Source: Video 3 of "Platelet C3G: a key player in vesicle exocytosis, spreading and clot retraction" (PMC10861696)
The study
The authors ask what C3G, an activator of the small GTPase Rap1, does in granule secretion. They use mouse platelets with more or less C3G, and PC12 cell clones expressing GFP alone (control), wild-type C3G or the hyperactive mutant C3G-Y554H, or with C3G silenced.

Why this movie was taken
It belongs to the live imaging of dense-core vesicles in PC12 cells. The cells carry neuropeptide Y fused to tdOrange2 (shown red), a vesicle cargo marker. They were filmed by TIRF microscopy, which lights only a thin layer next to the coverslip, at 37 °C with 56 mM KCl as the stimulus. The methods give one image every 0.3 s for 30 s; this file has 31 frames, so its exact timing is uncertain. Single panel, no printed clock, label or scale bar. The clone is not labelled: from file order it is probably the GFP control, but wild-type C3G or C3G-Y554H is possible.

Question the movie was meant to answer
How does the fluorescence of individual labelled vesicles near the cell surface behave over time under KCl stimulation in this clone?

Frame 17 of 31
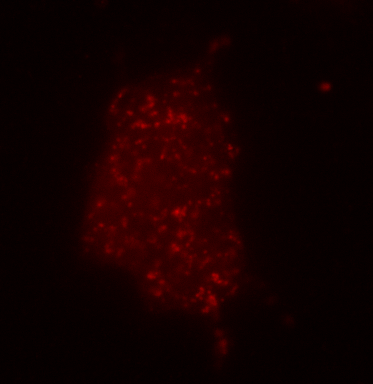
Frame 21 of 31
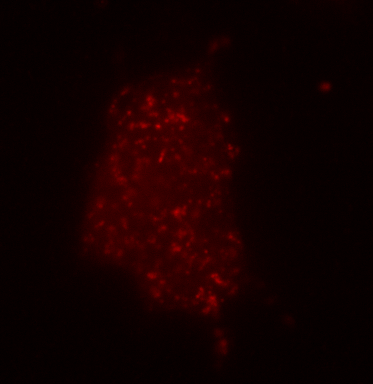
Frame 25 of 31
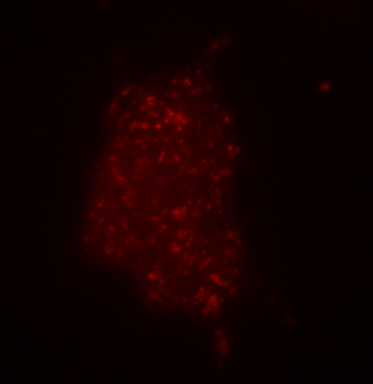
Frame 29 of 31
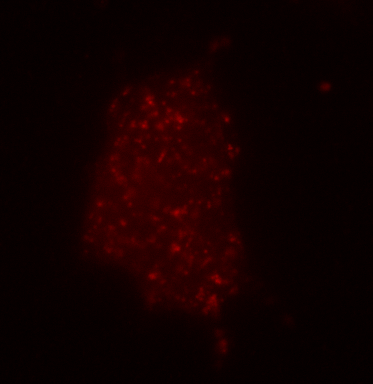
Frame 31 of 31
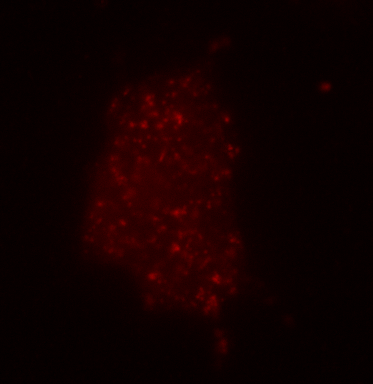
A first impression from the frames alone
A slanted rod-shaped carrier surfaces and keeps its position and angle to the end. A faint punctum around frame 16 becomes a short rod by frame 18. The rod is brightest around frames 20 to 23, looks two-lobed in some frames, then fluctuates in brightness and persists to frame 31. Dense-core vesicles usually appear as diffraction-limited round spots, so a stable rod is unusual. The first end to appear is the lower one, and the rest then extends upward, as if one end approached the membrane first. This would fit a tubular NPY carrier, such as an immature granule, an endosome or recaptured membrane, tilting down onto the cortex. Two vesicles on one track would also fit. The shape and persistence are seen; the identity is inferred.

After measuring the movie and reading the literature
A rod-shaped cargo carrier slides in and parks
Once, in one nerve-like cell, a short rod carrying a neuropeptide marker slid lengthwise, lower end first, into the thin lit layer beside the glass and then stayed almost still, keeping most of its signal, to the end of the film.

This report rests on one object in one cell. Its identity, its track and whether it has one continuous membrane could not be tested, because the movie has a single cargo marker.

A neuropeptide-filled rod does appear, but it travels in before it parks. In frame 14 there is a dim, broad smudge below the upper vesicle group. It advances down and left, narrows from 4.6 to about 3.1 pixels, brightens four-fold, and by frame 20 is a rod about 10 pixels long and 3 wide. Drift is at most 0.3 pixels and nearby spots stay round. The first reader was right about shape, order of appearance and persistence; 'keeps its position' holds only from about frame 20.

Is it one body or several vesicles? Its two brightness peaks shift almost equally during arrival and stay about 5 pixels apart. Their later step correlation is 0.87; 19 neighbouring vesicle pairs gave a median of 0.08 and a maximum of 0.68. A tapered line beats two spots in 6 of 6 frames, whereas the same test on 16 vesicle pairs favoured two spots or was nearly neutral. Against this, the two peaks persist, frames 16-18 fit three spots better, and without the large step at frame 24 the correlation drops to 0.72. Two independent vesicles are unlikely; a tightly tethered chain is not excluded.

My reading is an elongated carrier that slid lengthwise into the lit layer, lower end foremost, and was held at the cortex, perhaps slightly tilted. The translation is seen; tilt, microtubule transport and tubular membrane are inferred. 'Tilting down' in place is not needed.

It did not discharge abruptly, but it was not perfectly stable. From frames 20-22 to 29-31 it kept 69% of its signal, while the median of 89 other spots was 86%; only 11% of spots fell as much. A retreat of the rod from the glass, slow leakage or faster local bleaching could each explain this.

No clear counterpart was found in three other red PC12 movies, two of them dim. Clone and frame interval are unknown, so nothing follows about C3G, KCl dependence or speed. The length, about 0.65-0.7 micrometres, assumes Fig. 6B's pixel size.

The source paper does not describe it: Fig. 6 follows selected round vesicles and counts docking, release and area. The nearest work opened shows tubular post-Golgi carriers approaching as bright spots and fusing in HeLa cells; NPY is a known RAB6-carrier cargo, and granules that run and stop are known. This is a new case of a known kind. What remains is one parked rod, still mostly filled, in a stimulated neuroendocrine cell. Two-colour imaging with correlative electron microscopy would identify it.

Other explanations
(a) Three or more granules, or two, tightly tethered and moving as a unit, about 0.20. For: persistent peaks, line-like groups of vesicles elsewhere, three-spot preference in frames 16-18. Against: a line beats three equal-width spots in frames 20-31 and beats two spots in all frames of a check. A closely packed chain below resolution cannot be excluded.
(b) Two granules moving independently on one track, about 0.03: equal shifts in frames 17-21 and shared backward step speak against it.
(c) Tilting down in place as the main motion, about 0.03: the whole object translated; some tilt change is possible.
(d) Drift, blur, frame averaging, saturation or compression, about 0.02: neighbours stay round, drift is small, and it remains a rod while nearly still.
Identity within the best explanation (immature granule, constitutive Golgi carrier, recycling endosome, recaptured membrane) cannot be separated. No burst preceded it at the site, a weak point against local recapture.

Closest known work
Nearest: PMC10041652 (opened by passages). Post-Golgi LAMP1-delta tubular carriers in HeLa travel on microtubules and in TIRF are 'bright spots as they approach and fuse'. Same: an elongated secretory carrier first visible as a spot. Differs: other cell type, membrane cargo, fusion follows. Left as new: one NPY-filled rod that enters lengthwise and parks without a visible discharge in a KCl-stimulated PC12 cell.
PMC6605799 (opened by passages): NPY is a soluble cargo of RAB6 post-Golgi carriers that use microtubules; no rod or parking in passages read.
PMC4195697 (opened by passages): insulin granules in TIRF show stationary, diffusive and directed motion and switch modes; not about shape.
PMC3602456 (opened by passages): immature PC12 granules move on microtubules to the actin cortex and fuse with each other; no elongated-granule passage found.
PMC3375158 (opened by passages): PC12 granules are transported on microtubules and mostly immobilised under the membrane; no rod in passages read.
PMC1876815 (opened by passages): NPY-mRFP vesicles in chromaffin TIRF; no tubular case in passages read.

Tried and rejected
First crop missed the rod, corrected in a check. A Gaussian elongation search returned no output and is not used. The first ridge detector mainly found static chains of round vesicles; the stricter one recovered the rod but still returned 33 persistent tracks in this movie, many being clusters or cell protrusions, so no frequency of rods is claimed. Unbounded rod lengths in a check were rejected in favour of the Gaussian FWHM and the bounded test in a check. 'Keeps its cargo in full' was tested and rejected: the rod loses more than most spots. No speed is given because frame interval is uncertain.

